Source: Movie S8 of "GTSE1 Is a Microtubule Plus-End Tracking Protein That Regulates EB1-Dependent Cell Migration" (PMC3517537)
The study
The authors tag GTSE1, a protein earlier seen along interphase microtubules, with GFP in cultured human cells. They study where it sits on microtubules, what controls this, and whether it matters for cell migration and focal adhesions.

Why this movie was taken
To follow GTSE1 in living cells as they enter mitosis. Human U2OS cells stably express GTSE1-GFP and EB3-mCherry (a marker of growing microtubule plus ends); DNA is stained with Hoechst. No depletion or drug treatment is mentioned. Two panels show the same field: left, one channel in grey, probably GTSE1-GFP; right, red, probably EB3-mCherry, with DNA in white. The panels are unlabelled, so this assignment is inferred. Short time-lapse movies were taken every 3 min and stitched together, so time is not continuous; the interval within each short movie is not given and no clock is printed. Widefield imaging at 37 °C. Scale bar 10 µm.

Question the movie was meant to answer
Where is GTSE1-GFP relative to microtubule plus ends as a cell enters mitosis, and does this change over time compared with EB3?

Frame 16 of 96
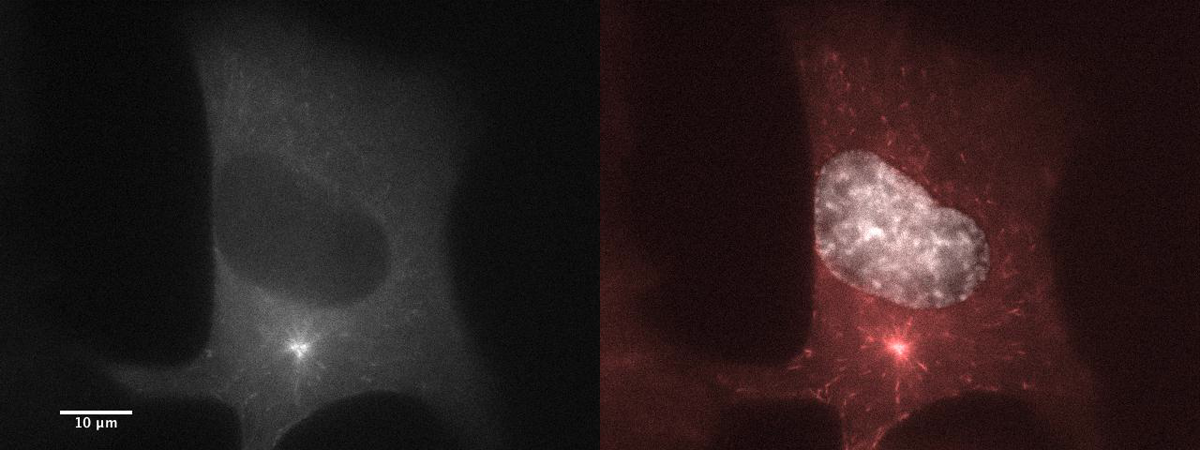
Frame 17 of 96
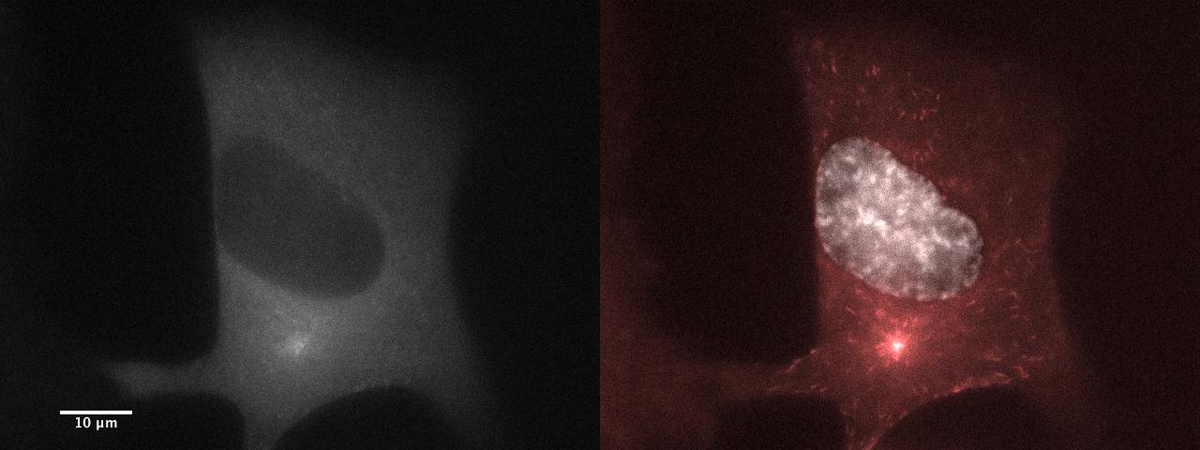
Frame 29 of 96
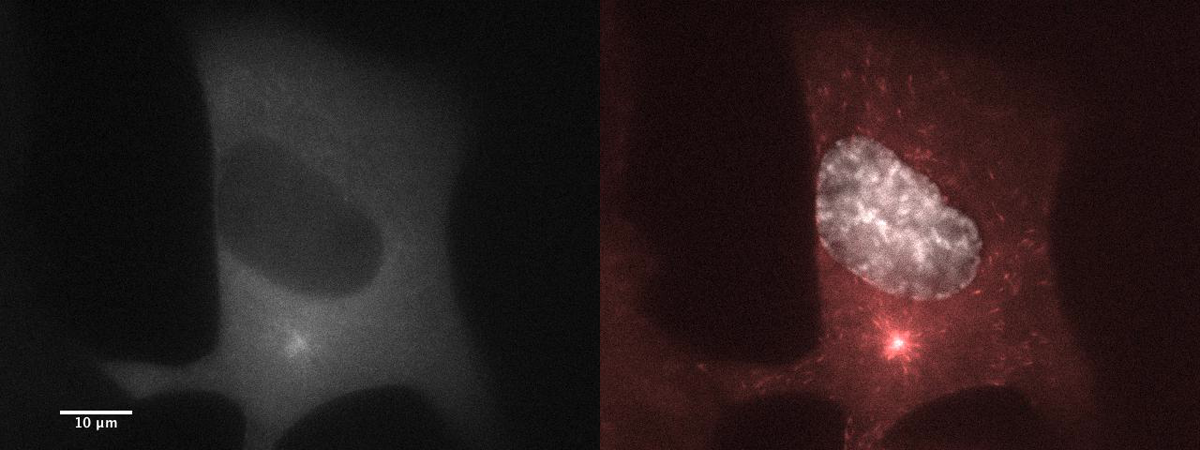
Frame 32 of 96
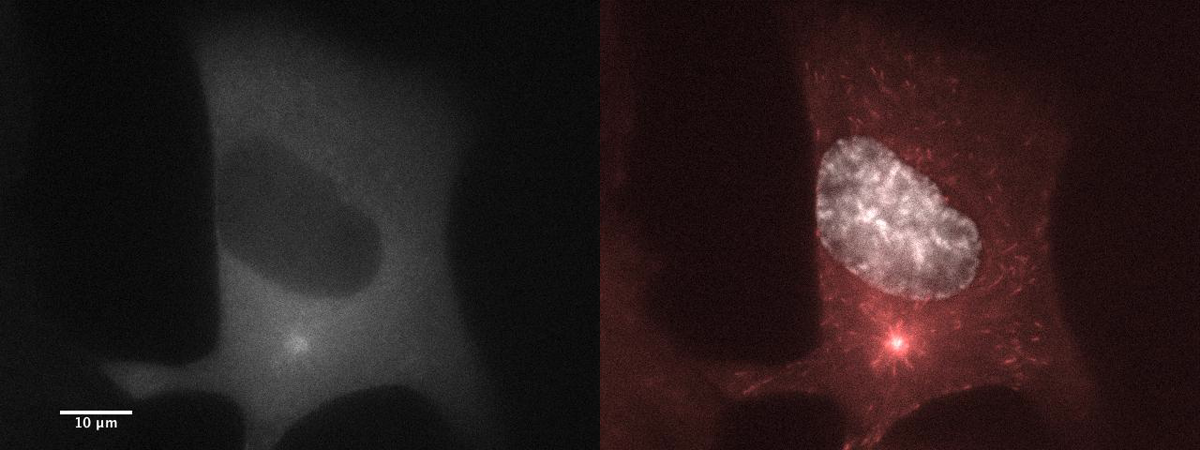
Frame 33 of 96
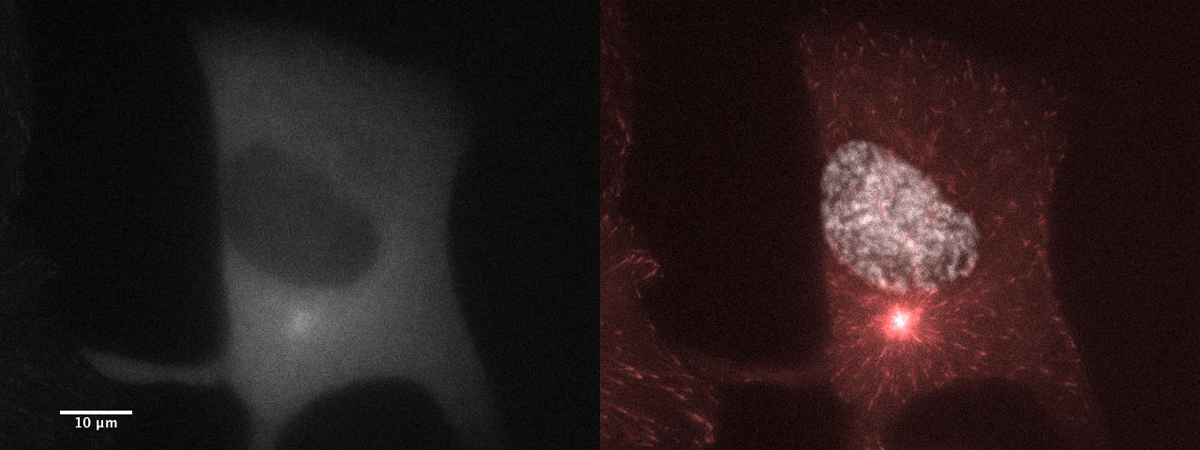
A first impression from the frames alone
GTSE1 partly leaves growing ends before chromosomes visibly condense. Frames: between 16 and 17 the GTSE1 streaks and aster arms drop to about half, while EB3 comets, diffuse GTSE1 and the sharp nuclear exclusion persist and the chromatin is still mottled. Weak GTSE1 arms still match EB3 arms through 32. Known: mitotic kinases rise gradually before envelope breakdown. Inference: GTSE1 release may be an early, graded readout of kinase activity, with some sites or molecules modified before the rest. The order is visible; the cause is not. The step falls at a splice between recordings, so its speed is unknown, and only one cell is shown.

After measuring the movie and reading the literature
GTSE1 starts leaving microtubule tips in early prophase
In the one human cell filmed entering mitosis, GTSE1 on growing microtubule ends fell by about half while the chromosomes still looked uncondensed and the nucleus still excluded the protein, although the end marker EB3 stayed bright.

What is missing comes first: one cell, one passage into mitosis, no kinase measurement, no envelope marker, and no in-focus neighbour at the key recording.

GTSE1 rides growing microtubule ends in interphase through EB1. The source paper says this stops at the prophase-to-prometaphase transition, about when the nuclear envelope breaks down. In the filmed cell the weakening starts earlier.

The file joins separate short recordings. GTSE1 per unit EB3 at comets was 0.240, 0.115 and 0.053 in the first three. Single frames do not overlap (16 against 16 against 16), and the first drop appears in 4 of 4 cell zones and 3 of 3 EB3-brightness bins. The brightest comets dim along with the median one, so no comet subset is spared. EB3 comets keep their height and profile across the first drop. Aster arms halve too and still follow EB3.

Exposure and bleaching are unlikely, since diffuse GFP rose and noise was equal. A focus shift is unlikely for the first drop: the GFP cell edge stays sharp, and simulated blur gives comets that are too broad. Counting against this, nuclear-to-surround GFP changed at the same splice, from 0.70 to 0.61, so something else moved as well. The second drop coincides with a focal change. A dim neighbour then comes into focus and still carries GTSE1 on its comets, showing that tracking was detectable.

The order needs care. Chromatin in 17-32 looks mottled, but its fine texture is already 5% up, so 'before obvious condensation' is the limit. Nuclear exclusion is intact in 17-32, similar to the start in 33-48 and nearly gone in 49-62. Whether release is smooth is unresolved: the ratio declines inside one recording of three.

In Figure 3C the 'prometaphase' panel still shows a dark nucleus, and the half-way recording seems omitted. In movie S9 structure returns over several recordings at exit, but shape changes confound it. No opened movie, 0 of 4, shows another entry.

Rising mitotic phosphorylation is the likeliest cause, by inference: TP sites flank both EB1-binding motifs, cyclin B stops tracking in extract, and Ensconsin is inactivated in prophase downstream of Cdk1. It was not tested in this cell. A later knock-in study states that GTSE1 tracks ends in all mitotic stages, which conflicts with near-complete loss; a small residue remains here.

The observation stands for one cell; its cause and generality do not. It refines a published timing.

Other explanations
1) GFP-specific focus shift at frame 17: about 8%. Against: cell edge 0.132 vs 0.128 and blur simulation, EB3 profile unchanged. For: nuclear/ring ratio changed 0.70 to 0.61. It contributes to the second drop. 2) Lower exposure or bleaching: below 3%; diffuse GFP rises, noise equal. 3) Competition from another EB-bound protein, or lower GTSE1 affinity for the lattice, rather than phosphorylation at the EB1 motifs: about 20%; untested. Fewer EB3 sites per end is unlikely, since EB3 per comet is unchanged. 4) Light stress from Hoechst and repeated imaging: about 5%; the cell proceeds into prometaphase, but no matched control exists. 5) Condensation has already begun in 17-32: about 40%, supported by the 5% texture rise, though that too could be a small focus change. It narrows 'before condensation' to 'before obvious condensation' and is compatible with release.

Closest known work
Nearest: PMC3517537 (source, opened), same cell and movie, loss of tracking and a Cdk1 proposal. Left as new: the measured half-way state before obvious condensation, with nuclear exclusion intact. Nearest for the kind of event: PMC5778756 (opened by keyword), Ensconsin/MAP7 inactivated in prophase by phosphorylation downstream of Cdk1/cyclin B, before the nuclear boundary dissolves; it cites Cdk1 activation about 20 min before that. Different protein and binding mode. Conflicting: PMC7875487 (opened by keyword), GTSE1-FKBP-GFP knock-in HeLa cells reported as tracking plus ends during all stages of mitosis (text; its Fig. S2D was not seen). This agrees with some residue here but not with loss near completion. PMC11962124 (opened by keyword): prophase-like state with slowly rising CDK1 and intact envelope; no GTSE1. PMC7265243 (opened by keyword): Cdk1 rises through prophase; no GTSE1. PMC4365484 (opened by keyword): no match for GTSE1 or prophase. PMC5354776, PMC4821873: abstracts only, EB1/EB2 phosphorylation. SLAIN2 is known here only as cited by the source.

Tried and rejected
Red-minus-green as EB3 was blocky and misplaced the aster; replaced by raw red outside the nucleus. It gave the same direction (0.44 falling to about 0.21, then 0.10). Neighbour control fails in 17-32 (out of focus). GFP nuclear-edge slope returned no value. Whole-field correlation in S9 was uninformative; mean-image structure used instead, confounded by shape change, while moving-comet residual there did not rise clearly until late. One script failed on formatting and was rerun. Residual signal in 33-62 is small but above random positions (12% and 10% above the 95th percentile, against 5% expected), so complete loss is not claimed; bleed-through from mCherry could not be excluded.

